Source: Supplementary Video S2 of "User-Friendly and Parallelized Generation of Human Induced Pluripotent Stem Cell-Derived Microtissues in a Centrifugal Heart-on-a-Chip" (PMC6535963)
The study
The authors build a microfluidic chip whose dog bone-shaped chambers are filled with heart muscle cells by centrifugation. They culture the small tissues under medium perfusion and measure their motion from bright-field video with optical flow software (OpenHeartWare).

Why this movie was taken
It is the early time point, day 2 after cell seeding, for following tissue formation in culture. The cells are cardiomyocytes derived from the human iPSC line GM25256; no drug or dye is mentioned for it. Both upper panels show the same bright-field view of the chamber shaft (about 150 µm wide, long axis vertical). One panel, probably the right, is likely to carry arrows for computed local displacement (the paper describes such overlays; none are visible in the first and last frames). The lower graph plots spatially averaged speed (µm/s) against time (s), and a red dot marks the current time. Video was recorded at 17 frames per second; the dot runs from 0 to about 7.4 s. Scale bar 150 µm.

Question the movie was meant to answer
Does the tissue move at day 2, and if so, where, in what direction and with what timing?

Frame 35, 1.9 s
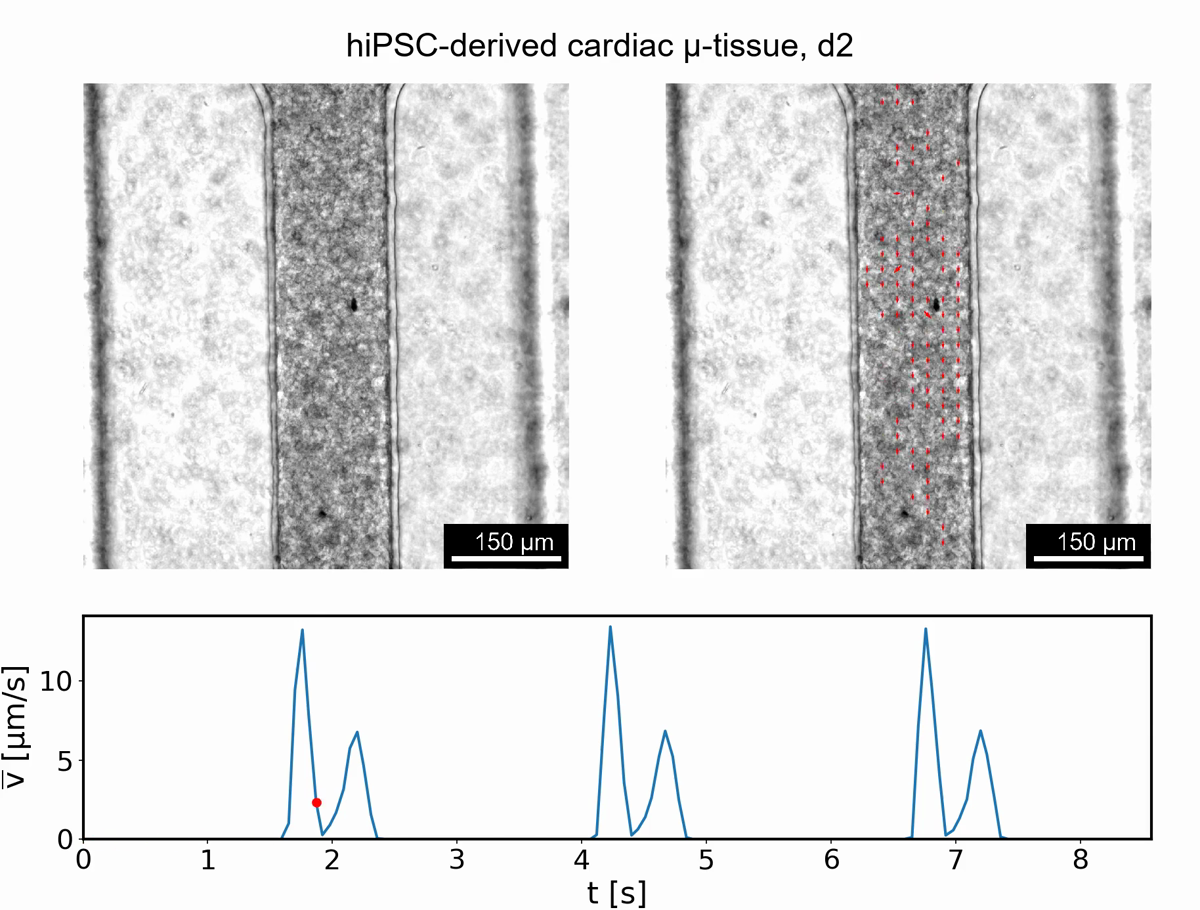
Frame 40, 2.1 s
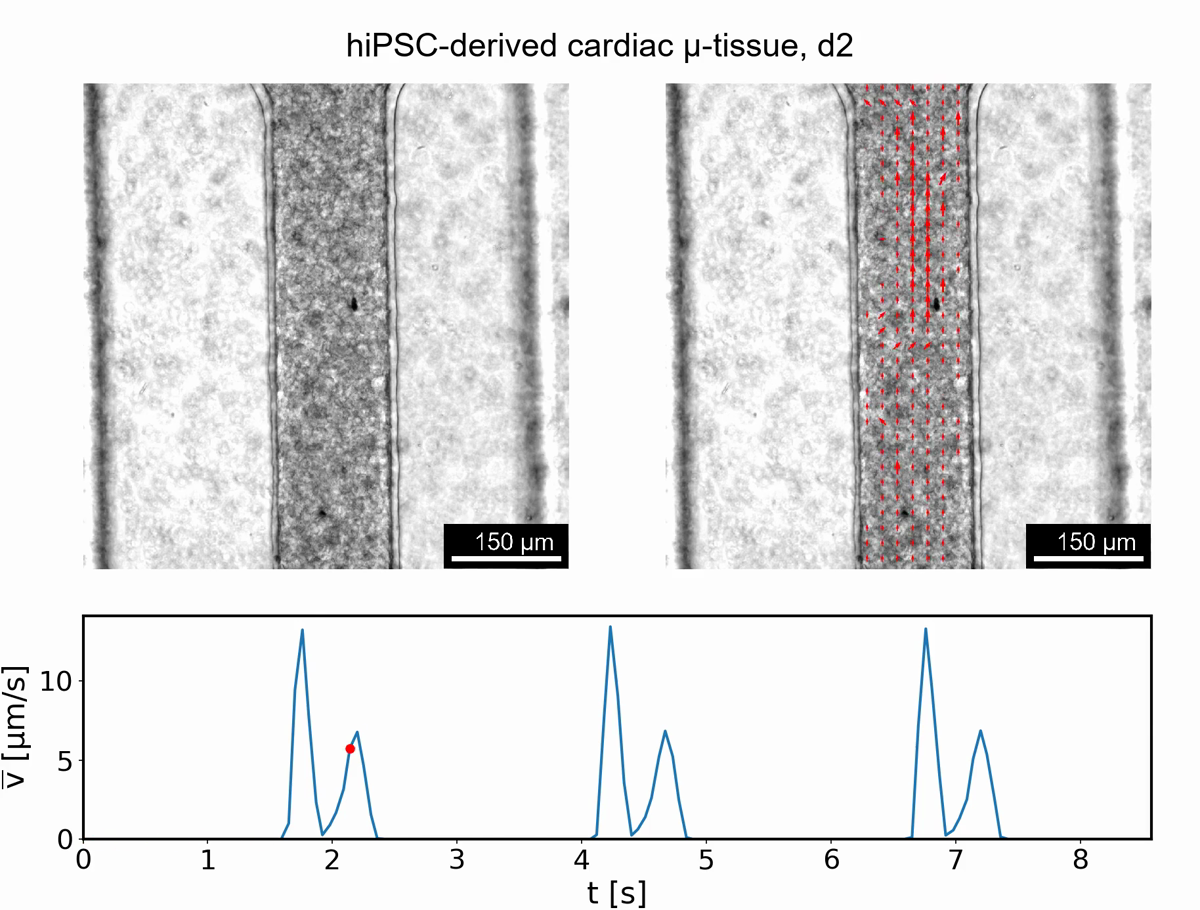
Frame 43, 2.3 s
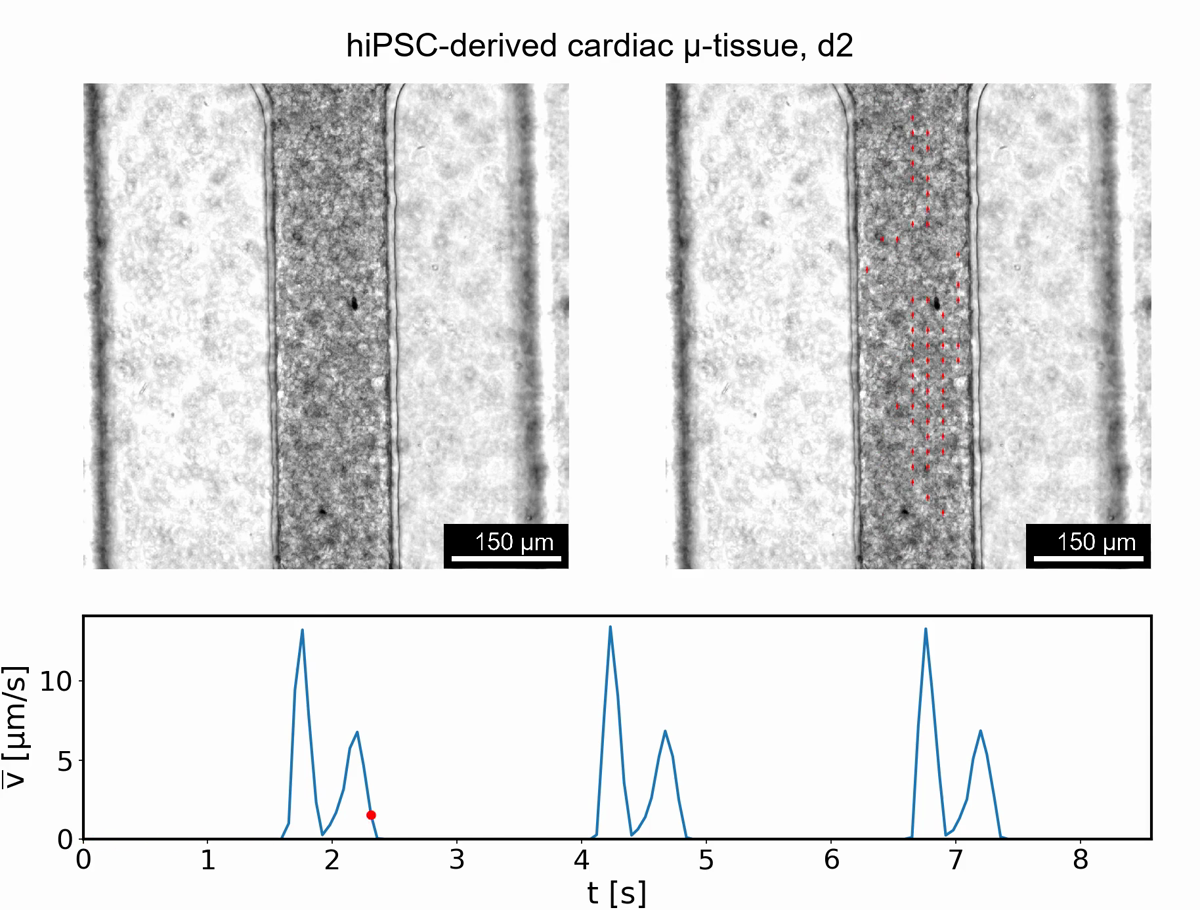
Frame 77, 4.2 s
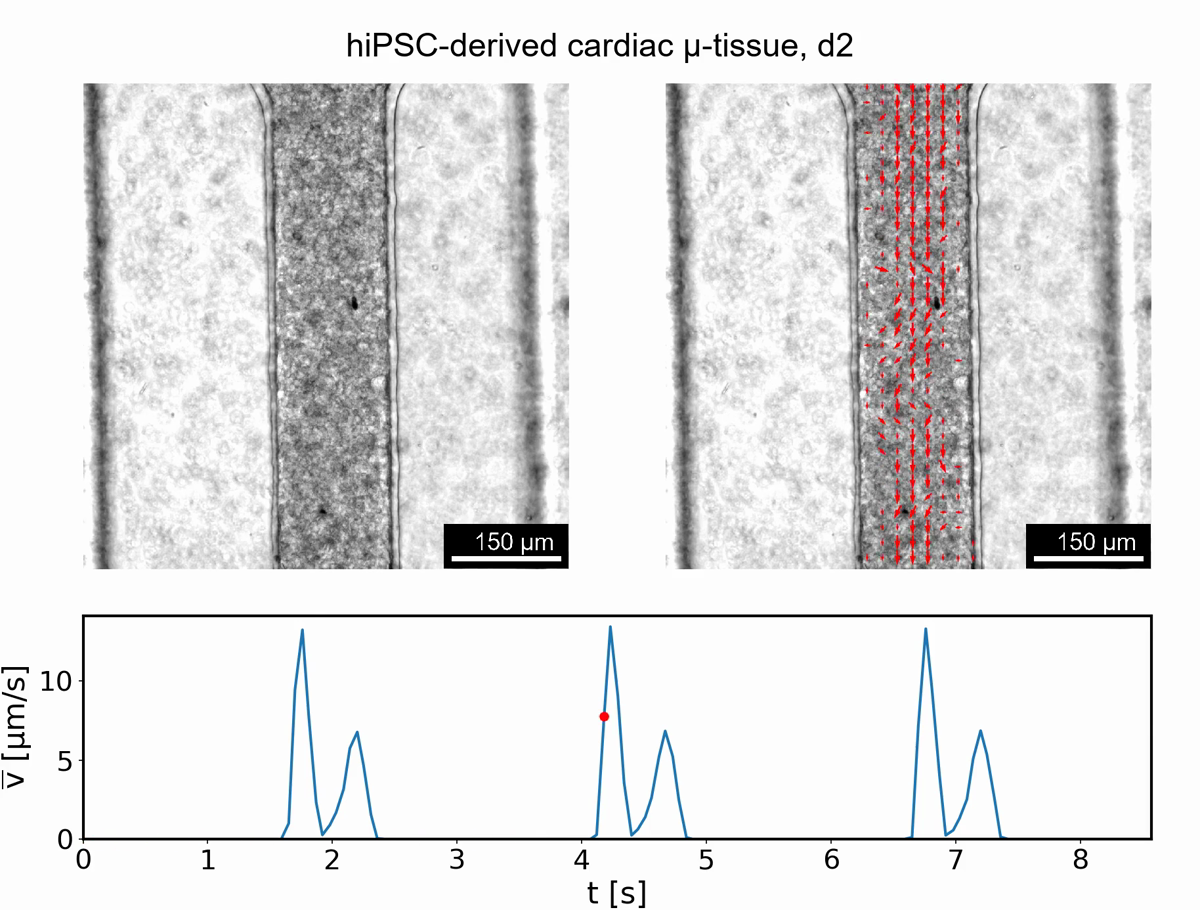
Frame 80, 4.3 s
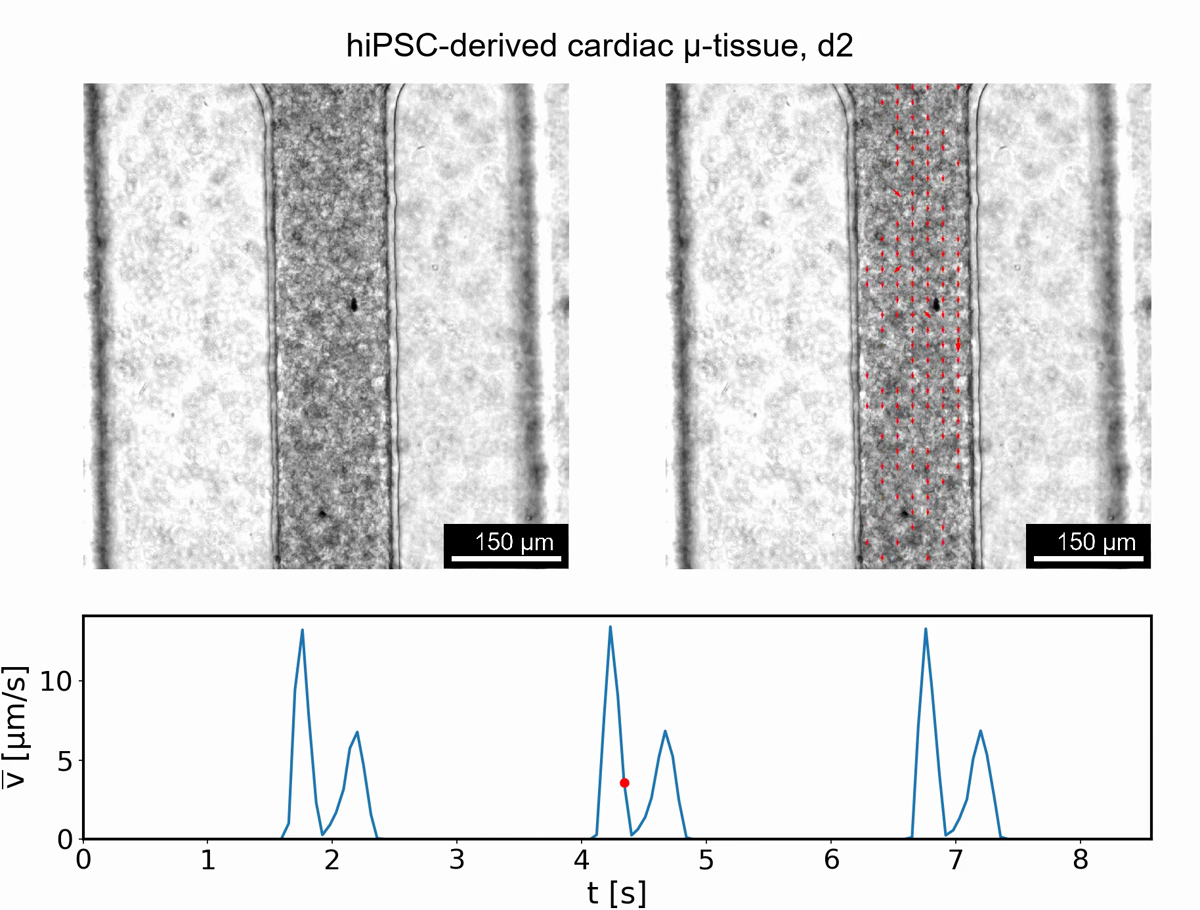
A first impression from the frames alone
One patch of cells is last to stop shortening and last to finish returning. Seen: near every turning point the last marked inward motion lies on the same side at or just past mid-shaft. At the ends of beats two and three, nearly the same few grid points carry the last return marks. Inference: being late in both directions suggests a time-shifted patch rather than a merely weaker or more strongly held one. Late activation, slow calcium clearance, a longer action potential or viscous drag could each cause it. The reported lags of tens of ms up to 0.1-0.2 s are much longer than conduction across this field would take in well-coupled iPSC-cardiomyocyte sheets.

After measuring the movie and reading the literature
One side of young heart tissue moves late
In the one two-day-old strip of human heart muscle filmed, the core of a region along one side starts moving about 30 to 40 thousandths of a second late and returns about 80 to 90 thousandths late in 3 of 3 beats, but the film cannot tell whether those cells act late or are carried late by their neighbours.

What is missing comes first: no voltage, calcium or drag was measured, the film runs at 17 frames per second, and one tissue with three beats is all there is. The cause is therefore untested, and no simple mechanical or timing model won when I compared them.

What is seen is solid. Each beat carries nearly the whole visible shaft downward by one to two movie pixels (up to about 2.8 um) and back. The first reader noticed that the authors' arrows die out last at one spot in both directions. They do, on nearly the same grid points, in 3 of 3 beats. Because those arrows come from coarse block matching, I tracked the unmarked panel at sub-pixel level. The core of the region rises 32-39 ms and returns 81-90 ms after the tissue median; a second tracker agrees. A late region defined in one beat is late in the other two in 6 of 6 comparisons. A synthetic beat with everything moving together shows no such lag, even when heavily compressed.

Two parts of the description must be narrowed. The patch is the core of a strip: 12 of 75 windows are late both ways in all beats, 11 along the right side and one by the left wall. And the signal is displacement, not shortening; tissue here is largely carried along.

Why late? In the core, passive dragging with a time constant of 65-70 ms beats a fixed delay in 9 of 9 fits and explains why the return lags more than the rise. Strain beside the core reverses as for a lagging inclusion. Elsewhere the result goes the other way: in the lower strip a shifted and slightly longer beat wins 9 of 9, at the right edge a plain delay wins 7 of 9, and drag is best in only 11 of 36 fits overall. Early stretch and late shortening below the core also fit late-activated muscle. I put passive lag at about 0.43, active lateness at 0.40, and projection or rotation at 0.14; these are judgements, close to a tie.

The source paper says the cells synchronize and shows only the spatial average for this tissue; Figs 5, 6 and 7 and the supplement contain no local timing. Uneven contraction and relaxation timing within hiPSC cardiac tissue is known, most closely from PMC7511828, and asynchrony is a routine metric. What is left is a single well-measured example and a caution that averaged traces can hide lags near 0.1 s. Recording at 100 frames per second with a calcium dye, comparing calcium onset and decay in the strip and at mid-width, would decide.

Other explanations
1) Late activation and/or longer contraction in or just below the strip, about 0.40. For: shift-plus-stretch is best in 9 of 9 fits in the lower strip (10-30 ms class shifts with 6-8% longer beat in the pooled fits), and a pure delay is best in 7 of 9 at the right edge and 5 of 9 in the left band; early stretch then late shortening at y 290-370 is the usual signature of late-activated muscle (established knowledge). Against: a pure delay is best in 0 of 9 core fits; displacement timing is not activation timing; no voltage or calcium.
2) Projection from different depths, or slight rotation or bending, about 0.14. For: late tissue on both walls at different heights, and an early wall opposite the core. Against: core amplitude (1.4 px) and brightness are ordinary. Not tested: single focal plane.
3) Artefact of thresholds, compression or noise, about 0.03. Against: two trackers, held-out beats, and the synthetic beat.

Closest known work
Nearest, PMC7511828 (opened, passages): hiPSC-cardiomyocyte sheets by motion vectors plus field potentials. Same: contraction starts at multiple sites, relaxation spreads in a pattern not following electrical spread alone, a region may be passively stretched. Differs: flat sheets, no confined strand.
PMC10965069 (opened, passages): MicroBundleCompute; subdomain strain traces show synchrony or its lack; synthetic passive inclusion. Differs: pillar-held bundles.
PMC13492994 (opened, passages): strain-peak asynchrony and global synchrony index as routine measures of microbundles. Differs: no such strip seen in what I read.
PMC3984432 (not opened): single cells.
Left as new: only the measurement, in one tissue, of a side strip whose core lags unequally on rise and return.

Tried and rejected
Grid or threshold artefact: dense tracking keeps the patch. Compression or low texture (31st percentile): synthetic test negative. Small amplitude as cause: correlation with half-return time only -0.22. Pure delay everywhere: fails in the core (0 of 9), yet wins at the right edge (7 of 9) and left band (5 of 9). Drag everywhere: fails, 11 of 36. Shift-plus-stretch everywhere: 13 of 36; no model wins overall (these comparisons treat frames as independent, so they are approximate). Pixel-scale strain maps too patchy to locate active cells. Videos 5 and 7: displacement too small.

